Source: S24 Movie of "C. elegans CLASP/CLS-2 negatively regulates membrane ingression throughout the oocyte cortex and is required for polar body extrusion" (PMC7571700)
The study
The authors use live imaging to compare spindle structure, polar body extrusion and the oocyte cortex in control C. elegans oocytes and oocytes lacking the CLASP protein CLS-2, the kinesin KLP-18 or the katanin MEI-1.

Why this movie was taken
It belongs to a set following contractile proteins across the oocyte cortex in meiosis I. Three example ex utero oocytes are shown side by side. Magenta is mCherry::H2B (chromosomes). Identity is unsure: the caption says cls-2(or1948) mutant with NMY-2::GFP (non-muscle myosin II), but the text's movie order implies control with mNeonGreen::ANI-1 (anillin), which fits the frames better. Treat genotype and green marker as unconfirmed. Spinning disk confocal, probably maximum projected (1 µm z-spacing); stacks every 10 s, so 37 frames cover about 6 min if none were skipped. No clock or scale bar is visible in the frames supplied.

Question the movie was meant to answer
Where is the green-tagged protein in the oocyte during meiosis I, and does its distribution change over time?

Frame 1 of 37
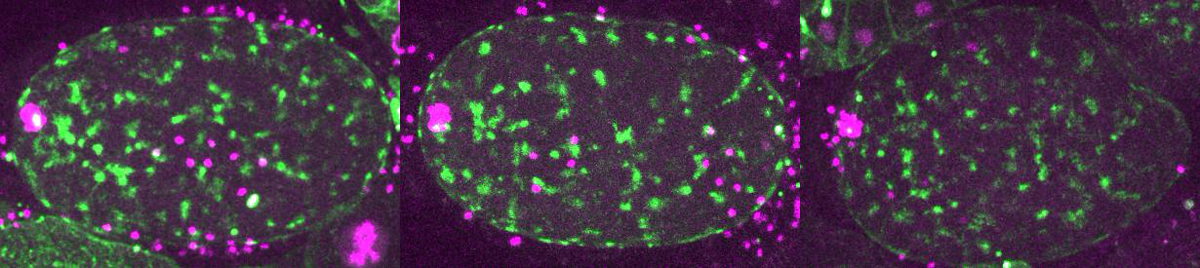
These are three fertilized or newly ovulated C. elegans oocytes, each about to divide very unequally. In meiosis I, a small acentrosomal spindle at the cortex separates homologous chromosomes and one set is discarded in a polar body. From other work, actomyosin is active across the whole oocyte cortex and the polar body's contractile ring forms within that network [PMC10569601]; RhoA drives its assembly, myosin NMY-2 supplies force, and anillin ANI-1 scaffolds the network and helps shape the ring into a tube. The movie asks where one of these proteins sits and whether it redistributes. The marker and genotype are not settled by the caption, but the third oocyte appears to be the one shown end-on in the study's S19 Movie, labelled control mNG::ANI-1, so anillin in control oocytes is the likelier reading.

At the start, each oocyte holds its H2B-labelled chromosomes in one compact cluster close to the cortex at one end, with no separated sets and no polar body, so this is probably before anaphase segregation. The tagged protein already forms discrete patches over the whole surface, with short stretches along the cell edge, rather than a ring around the chromosomes. The third oocyte's patches are smaller and dimmer, perhaps reflecting an earlier stage or a different focal depth. The many small H2B spots around and over the oocytes are probably sperm nuclei, some projected onto the cell.

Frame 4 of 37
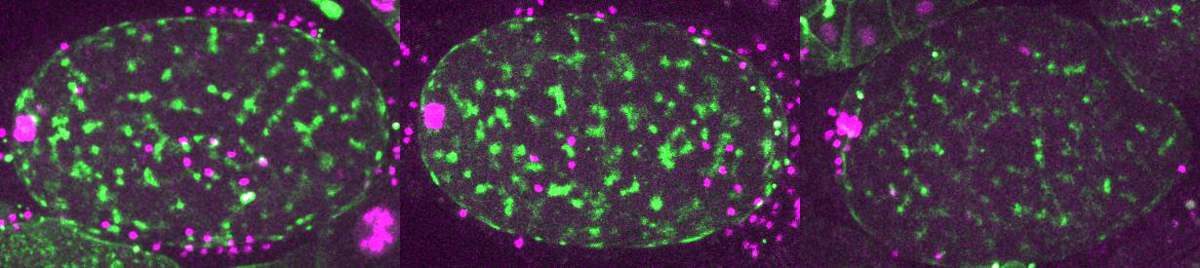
The cortical contractile network is remodelling over roughly 30 s: patches form, condense and dissolve within tens of seconds. In the first oocyte, faint haze at the end away from the chromosomes gathers into a compact branched patch, while the large cluster near the chromosomes thins and breaks up. The second oocyte's sparse half fills with patches, some condensing from diffuse clouds. Local recruitment plus actomyosin contraction would explain this better than patches simply sliding, and pulsed RhoA activity, known from C. elegans zygotes [PMC5354522], is a likely driver not visible here. The third oocyte's patches stay small and become dimmer.

The chromosomes remain one cluster in each oocyte, with no ring. In the first, the cluster and the adjoining cell end shift outward together, so the chromosomes are not clearly nearing the cortex. In the second, the gap between cluster and cell margin narrows slightly, by about 1% of the cell's length, as expected if the spindle is settling against the cortex. Tagged signal overlapping the chromosomes fades in the first two, possibly because a cortical patch above them dissolved. Activity is still cortex-wide, with no sign of focusing at the spindle.

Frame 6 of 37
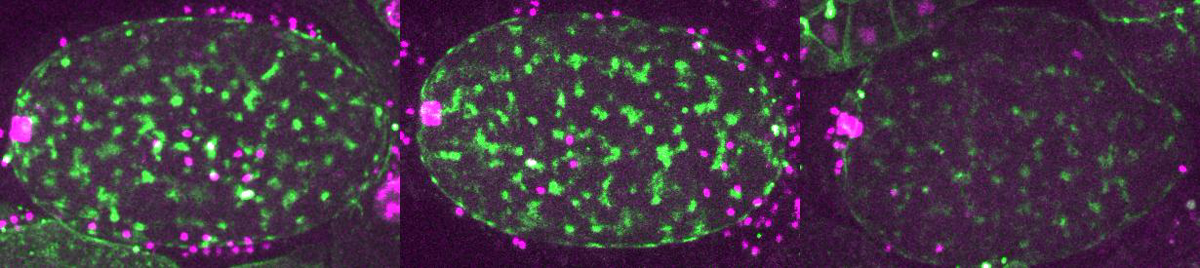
The cortical network keeps turning over across each oocyte, and some patches now grow by joining. In the second oocyte, two neighbouring patches below the chromosomes fuse into one short bar within about 10 s, and others nearer the middle become thicker and branched. Patches elsewhere fade, including one near the bar. Local contraction could draw neighbours together, although new recruitment filling the gap would look the same. In the first oocyte, several patches in the upper half shrink or dim while others persist. The third oocyte's patches fade further, through disassembly or a change in focus.

Each oocyte still has a single chromosome mass, so no segregation is visible. In the first, the mass moves toward the cortex while the neighbouring cell margin holds almost still, and the gap between them narrows by about a third. This fits a spindle shortening and seating itself at the cortex, which is known to precede anaphase in these oocytes, although spindle microtubules are unlabelled. In the second the gap changes little. Tagged signal overlaps the chromosomes again, as a faint band across the second oocyte's cluster. It could be cortical or spindle-associated, since projection would merge them; no ring has formed.

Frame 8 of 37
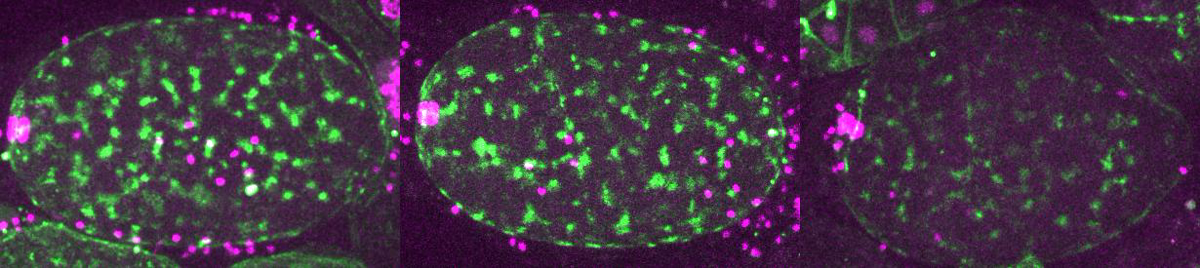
The contractile network is assembling and dismantling side by side at the chromosome end of the second oocyte. The short bar below the chromosomes thins at its middle and leaves two small, dim remnants within about 20 s, so the earlier fusion was short-lived. Farther from that end, a branched patch draws into a dense, compact mass, while the patch touching the chromosomes loses its long arm and thickens into a short wedge. Such different fates so close together suggest local control of assembly, probably through RhoA and actin turnover, rather than a uniform contraction.

Tagged signal over the second oocyte's chromosomes changes from a faint central band to a brighter spot on the cortex-facing side. This could be early recruitment above the spindle or a passing cortical patch seen in projection; no ring is evident. In the first oocyte, signal also overlaps the chromosomes, but separated sets cannot be resolved. The third oocyte's network stays weak, though some patches persist or sharpen rather than continuing to fade.

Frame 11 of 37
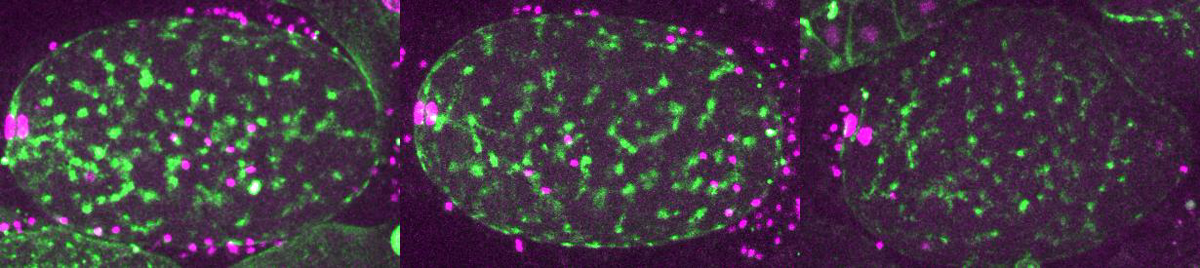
All three oocytes have entered anaphase I: each chromosome mass divides into two sets along an axis running inward from the cortex. In the first two oocytes, a dark gap opens over about 20 s between two parallel plates, one against the cell end and one just inside it. The third oocyte's mass was already two-lobed, and its lobes now draw apart on a tilted axis. In C. elegans oocytes, central-spindle microtubules probably drive much of this separation by pushing the sets apart. Because CLS-2 loss severely disrupts segregation in other work, these clean splits favour control oocytes without proving it.

Meanwhile, the third oocyte's cortical network strengthens into more numerous, brighter patches, especially near the chromosomes, which argues against bleaching as the cause of its earlier fading. A rise in RhoA activity around anaphase onset could explain this, although focus may contribute. The first two cortices keep remodelling. Tagged signal still overlaps the second oocyte's inner set, but no contractile ring is discernible.

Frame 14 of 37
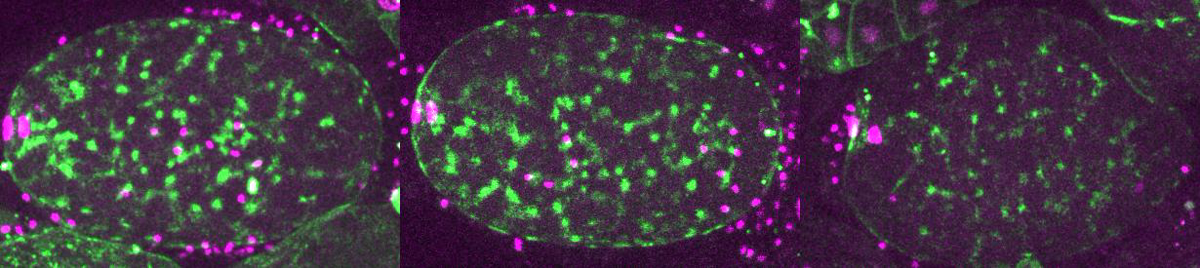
Anaphase I continues in all three oocytes. The gap between chromosome sets widens steadily over about 30 s, most clearly in the third, where the inner set moves deeper while the outer set stays near the cortex. This fits central-spindle elongation, although microtubules are unlabelled. The sets remain compact, with no obvious lagging chromatin.

In the third oocyte, tagged protein now overlaps the outer chromosome set from one time point to the next, so this is more than a passing flicker. From the side no ring can be resolved, but an end-on view of what appears to be the same oocyte (the study's S19 Movie) shows a wide, uneven loop encircling the chromosomes by this time. The overlap is therefore probably one part of an early contractile ring, recruited at the cortex where the polar body should form. In the first oocyte, patches beside the inner set lengthen into thick bars, while a bar farther away shrinks to a small remnant; local tension could align the network there.

The third oocyte's cortical patches become sparser and dimmer again near the chromosomes, so their earlier strengthening was brief. The other two oocytes remain patchy across the cortex.

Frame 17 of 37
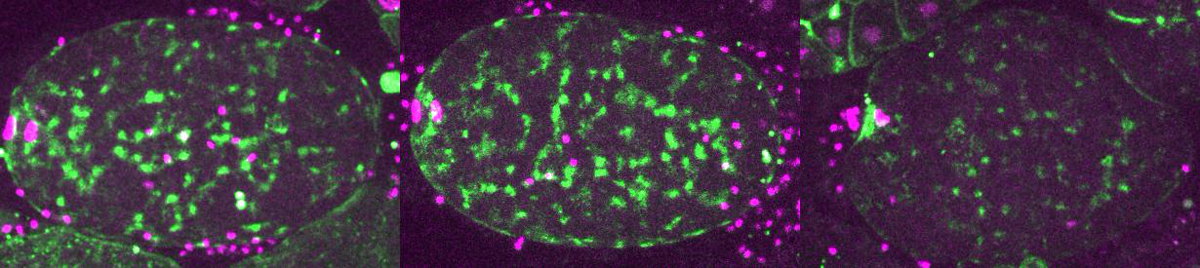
The third oocyte now concentrates the tagged protein at the site of polar body formation. Over about 30 s, the signal shifts from overlapping the outer chromosome set to a dense wedge between the sets, while the remaining cortical patches become sparse. The wedge is probably the contractile ring seen from the side: end-on, in what appears to be the same oocyte (S19 Movie), the loop brightens, becomes continuous and narrows around a still open centre. The outer set now lies at or beyond the apparent cell edge, so the ring and membrane have probably begun to move inward past it, although the membrane is unlabelled.

The second oocyte gathers signal on both sides of the gap between its sets, as expected for a ring viewed edge-on, with some still over the inner set. In the first, signal appears beside the outer set's inner face. Both keep abundant cortical patches, so local recruitment need not await loss of the global network. Chromosome sets continue to separate modestly.

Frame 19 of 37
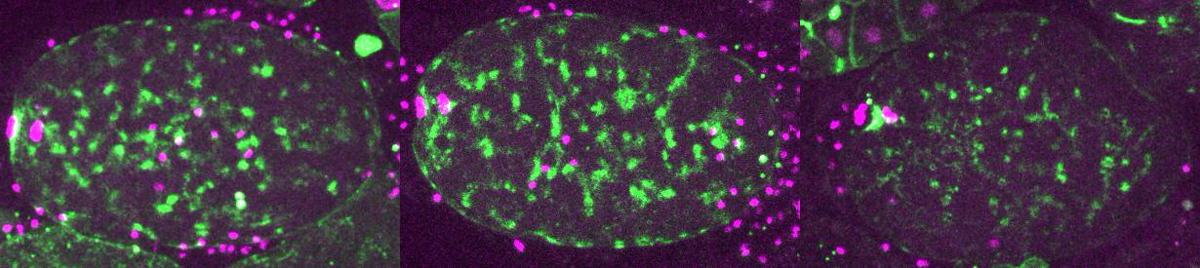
The first oocyte now builds up the tagged protein where polar body formation is expected. Signal lengthens along the inner face of its outer chromosome set and continues along the neighbouring cortex, while the inner set moves deeper. A contractile ring seen edge-on would look like this, although a cortical sheet would too. The second oocyte's flanking signal rearranges: the upper patch thins, the lower one stretches into a bar slanting inward, and a thin strip appears beside the outer set. This makes its earlier ring-like reading less secure. In the third, the wedge stays between the sets but becomes more branched and curved; end-on (S19 Movie, apparently the same oocyte) the ring's opening shrinks to a small hole. Both its chromosome sets also begin to shift inward together while nearby sperm nuclei stay put, so the constricting site is probably being drawn into the cell.

The third oocyte's cortex refills with many fine patches within about 20 s, so its earlier sparseness was not permanent loss; renewed assembly is likely, though focus may contribute. In the second, patches link into a second long chain across the cell, probably through contraction and new recruitment along lines of tension. Local accumulation thus coexists with cortex-wide activity.

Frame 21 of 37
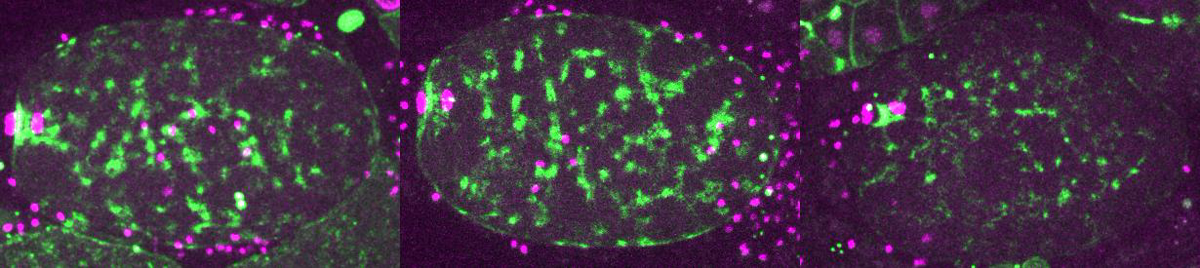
The first two oocytes now reach the arrangement the third showed earlier, with the tagged protein concentrated between the chromosome sets. In the second, a thin strip thickens within about 20 s into a continuous band along the inner face of the outer set, joining the cortex on both sides. The outer set lies outside this line, so the contractile cortex has probably passed inward around it. The slanting bar meanwhile breaks into faint fragments, so it was probably a separate cortical assembly rather than one side of a ring.

In the first oocyte, the band brightens and signal spreads inward to the inner set. A ring deepening toward a tube, as known from other work, could look like this, but so could overlapping cortical patches; projection hides any opening. The third keeps its wedge between the sets as its inner set moves deeper and the gap widens further. End-on (S19 Movie, apparently the same oocyte), its ring has almost closed, leaving at most a pinhole, but no clear separation of a polar body is visible.

Elsewhere, the second oocyte's newer long chain breaks up as patches assemble nearby, so cortex-wide turnover continues alongside local recruitment.

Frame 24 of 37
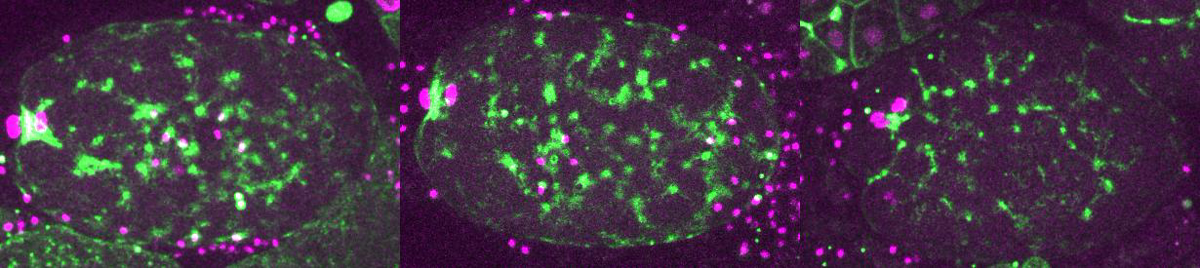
The oocytes now diverge at the polar body site. In the first, the local assembly keeps growing inward: over about 30 s the band between the chromosome sets fills out to overlap the inner set, with arms flaring into the adjacent cortex. A ring lengthening into a tube could look like this, but so could cortex being drawn toward the site. The second oocyte keeps a compact band between its sets as fragments just inside it fade.

In the third, the outer set is carried farther inward while the inner set hardly moves, so the two come closer; their axis tilts, and the tagged wedge shrinks and moves beside the gap. Sperm nuclei around that end stay put, so the outer set's movement is not drift of the whole field. The nascent polar body may be drawn in and rotated by the attached cortex, to which new strands now run from the site. Neither completed extrusion nor failure can be concluded.

Its fine cortical patches meanwhile give way to fewer, thicker, linked ones. In the first oocyte, scattered patches condense into a bar and then a dense block, while a few small hollow patches appear transiently in the second, so network remodelling continues through ring formation.

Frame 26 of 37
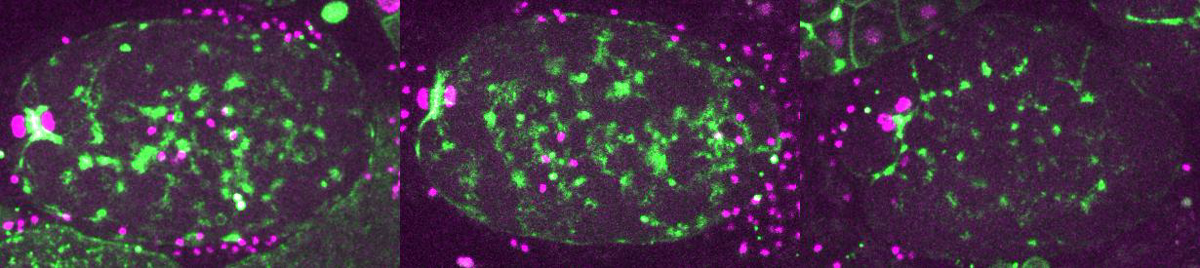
The first oocyte's contractile assembly has taken a spool-like form between the chromosome sets. Signal no longer covers the inner set and instead spans the gap, flaring at its inner end. This favours a ring deepening into a tube over a cortical patch projected onto the chromosomes, although no opening is resolved. The second oocyte keeps its band, whose lower tail joins brighter cortex along the cell end. In the third, the wedge stays beside the closely spaced sets and links through strands to an arc of cortex below, with no visible recovery or clear abscission. These links suggest that the site is mechanically continuous with the surrounding cortex.

In the second oocyte, several small hollow patches become solid within about 10 s, while loose fragments farther inward condense into a dense block. Contraction closing miniature actomyosin rings could explain the filling, as could recruitment into their centres. At least one of these patches was solid 10 s before it hollowed, so its centre empties and refills rather than the patch beginning as a ring. The third oocyte's cortex still carries linked patches well away from the site, about as extensive as at anaphase onset, and only begins to thin.

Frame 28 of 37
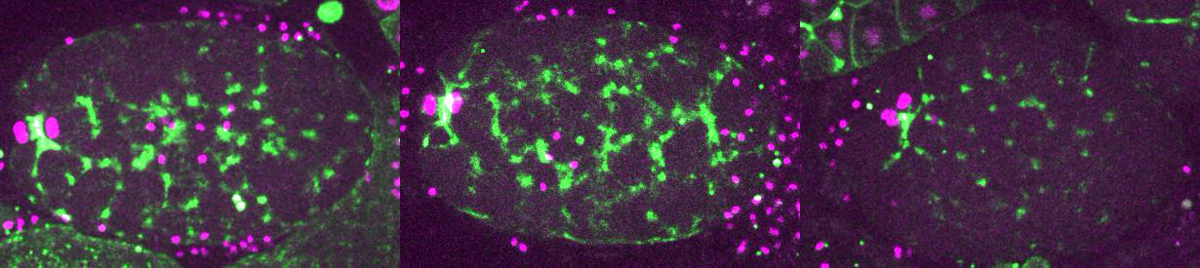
The second oocyte's contractile assembly changes from a flat band into a thicker, shorter spool. The tagged protein spreads from the outer set's inner face to the near side of the inner set, and arms flare into the cortex on both sides. This resembles the first oocyte's earlier change and supports a ring deepening into a tube, though no opening is resolved. Both chromosome sets shift inward together with little change in spacing, while a nearby sperm nucleus stays put. The division site itself is therefore probably being drawn in, perhaps by the surrounding cortex.

Across that oocyte, grainy clouds and separate patches condense into long, branched bars with sparse areas between them. Contraction pulling patches into line, plus new recruitment, could produce this within about 20 s.

The first oocyte keeps its spool. In the third, the cortical arc below the site condenses into a short bar and then breaks up, while the rest of its network loses about half its extent; its wedge persists beside closely spaced sets, with extrusion still unresolved.

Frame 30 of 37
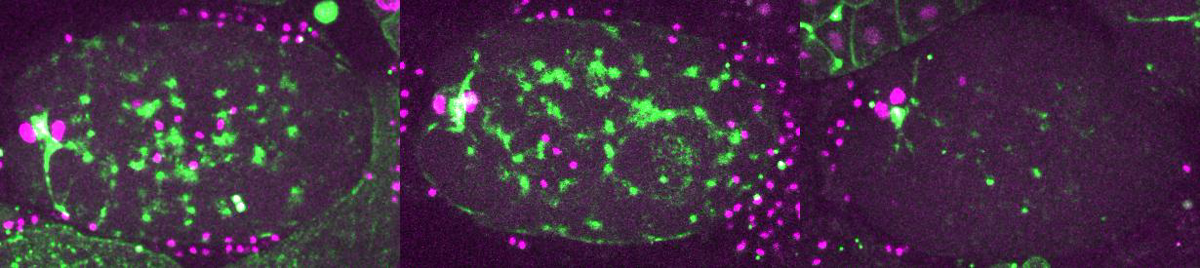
The second oocyte's cortex shows how quickly contractile material is replaced. Within about 10 s, a loose cloud assembles in a sparsely covered area between existing patches, then thickens into a dense block with a tail. Meanwhile one long bar splits into a row of separate pieces and another largely dissolves, leaving a fresh grainy cloud nearby. The cloud's sudden appearance favours local recruitment followed by contraction, rather than patches sliding together.

At its division site, the spool persists as both chromosome sets move farther inward, and faint rounded signal appears around the outer set, possibly the cortex of the nascent polar body. The first oocyte's sets also shift inward together while an arm from its spool draws into a thicker, more continuous strand reaching the cell edge. Pulling along such links is plausible, but whole-cell movement could contribute.

The third oocyte's wedge shrinks to a compact focus beside its sets as its cortex loses most patches, so local signal outlasts the wider network there. No oocyte shows clear abscission.

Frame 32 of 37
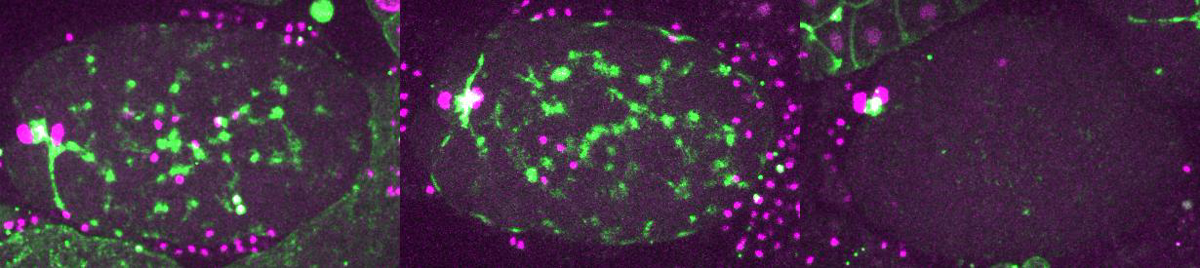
The third oocyte has now nearly shut down its cortex-wide contractile network, while tagged protein persists at the division site. Within about 10 s the strands linking that site to the surrounding cortex vanish, and almost all remaining patches are gone by 20 s. Its focus becomes rounder and lies partly between the chromosome sets, as a constricted ring or midbody-like remnant might. Both sets and the focus move outward together while neighbouring sperm nuclei stay put. Lost inward tension could release the site this way, although cell shape change or whole-cell movement could also contribute. Abscission is still unresolved.

The second oocyte draws its ragged spool into a compact, bright focus against the inner set, with slender arms still reaching the cortex. This is probably further ring constriction, though projection hides any opening. Its grainy cloud disperses as patches elsewhere condense into a thick bar. The first oocyte's spool and set spacing barely change, so the three sites are progressing out of step.

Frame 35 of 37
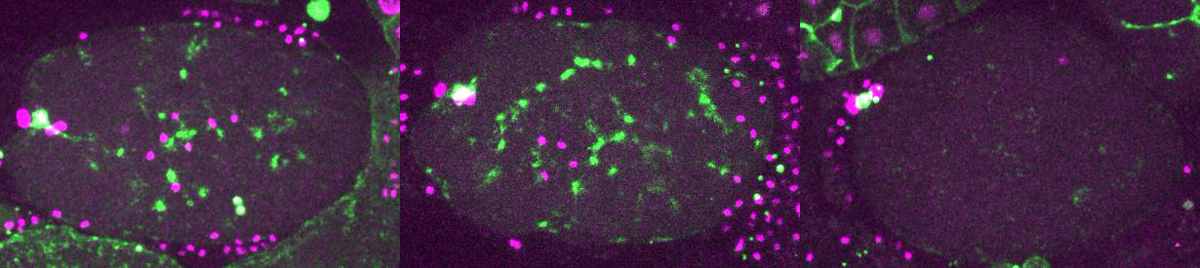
The first two oocytes now disconnect their division sites from the surrounding cortex, as the third did earlier, while the local assembly stays bright. In the first, the long strand to the cell edge thins within 10 s and is gone by 20 s, and the inward arm then fades. The second loses its lower arm first, then its upper one. Dissolution rather than retraction best describes the first oocyte's strand, probably as RhoA activity falls and actomyosin disassembles.

The first oocyte's site shifts mostly after the strand has gone and its inner set becomes tilted and two-lobed, so release of tension or rotation is possible. In the second, the site moves inward for a further 10 s, then reverses and moves outward as its last arm shortens, while nearby sperm nuclei stay put; the sets also come slightly closer as the focus compacts against the inner set. Both networks become sparser, and bleaching alone cannot explain this while the sites stay bright.

The third keeps its focus between the sets. Its chromatin looks more subdivided, which may be individual chromosomes seen from a new angle, or sperm nuclei and a bright extracellular body now overlapping it. Its cortex stays almost bare, with a weak cloud. Abscission remains unproven in all three.

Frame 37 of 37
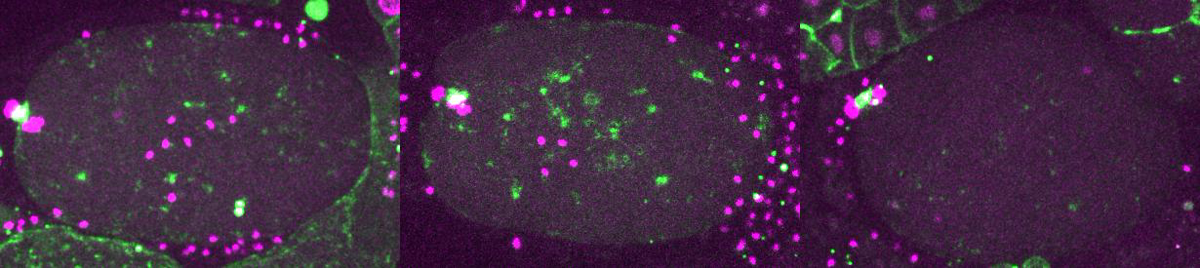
All three oocytes finish with the tagged protein concentrated between their chromosome sets as cortex-wide activity winds down. In the first, the last inward strand is gone within 10 s. The site and inner set move outward while nearby sperm nuclei stay put, and the notched cell end becomes rounder. Loss of inward pull, probably as RhoA activity falls, could let the indentation relax, though rotation may contribute. Its outer set now projects at the cell margin beside a bright focus, consistent with a constricted ring or midbody-like remnant, but abscission is not shown.

The second oocyte's long bars fragment into small patches, perhaps some hollow, as its site shifts a little farther outward. The third's weak cloud briefly condenses and fades, while its focus persists.

Thus the protein begins in dynamic cortical patches, accumulates at the polar body site during anaphase and outlasts most of the network there. The bare, smooth cortex left behind resembles the study's anillin movies; its control myosin movie keeps more small cortical specks at this stage. With the clean chromosome segregation, this makes mNG::ANI-1 in control oocytes the most likely identity, although the caption disagrees.

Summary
These oocytes discard one chromosome set by combining a contractile network across the whole cortex with local assembly around the outer set. At 0 s (frame 1), each had a single chromosome mass near the cortex and tagged patches over its surface. Patches formed, fused, condensed and dissolved within tens of seconds, probably through pulsed RhoA activity and actomyosin turnover, neither of which was imaged. By about 100 s (frame 11), two chromosome sets were visible in all three. Tagged protein then accumulated between the sets: in the third oocyte by about 160 s, and in the first two by about 200 s (frame 21). The first two assemblies deepened from bands into spools by about 250–270 s, consistent with a ring becoming a tube. An end-on view of what appears to be the third oocyte (the study's S19 Movie) shows an open ring closing over roughly 130–210 s. All three sites were drawn inward during constriction and later moved back outward. The third oocyte's wider network had nearly disappeared by about 310 s; the others' thinned later. By 360 s (frame 37), compact foci persisted between the sets. Abscission was not shown.

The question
The movie answers where and when: the tagged protein starts in patches across the cortex (frame 1), remains there through early anaphase (frame 11), accumulates between the chromosome sets while many patches persist (frames 17–21), forms spool-like assemblies in the first two oocytes (frames 26–28), and remains there as most patches disappear (frames 32–37). Projection leaves ring or tube geometry uncertain in the first two, along with some overlap with chromosomes. The protein is most likely mNG::ANI-1 in control oocytes. The third oocyte matches a movie labelled that way, the late cortex is as smooth as in the other anillin movie and less speckled than in the control myosin movie, and chromosomes separate cleanly, unlike the single masses in the study's cls-2 anillin movie. The caption says otherwise, so confidence is high but not complete.

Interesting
First, patches in the second oocyte briefly lined up across the cell's long axis during ring assembly (frames 19–22), then lost or reversed that alignment; the first oocyte showed no sustained alignment. This could reflect anisotropic cortical tension, but confidence is low because it is one cell and compression or cell shape could contribute. Laser-cutting the cortex in both directions at that stage would test it.

Second, strands linking the division site to the cortex disappeared before or as the sites moved outward (frames 30–37). The network may pull the site inward until it disassembles. The sequence is fairly clear but the cause is not, since rotation or cell movement could contribute. Severing strands early and tracking a membrane marker would test this.

Third, small hollow patches in the second oocyte filled within about 10 s (frames 25–26), and at least one had been solid 10 s before it hollowed. They may be miniature contractile rings, or patches whose centres empty and refill. Confidence is low at this resolution; fast imaging of myosin, anillin and a RhoA sensor could distinguish contraction from central recruitment.

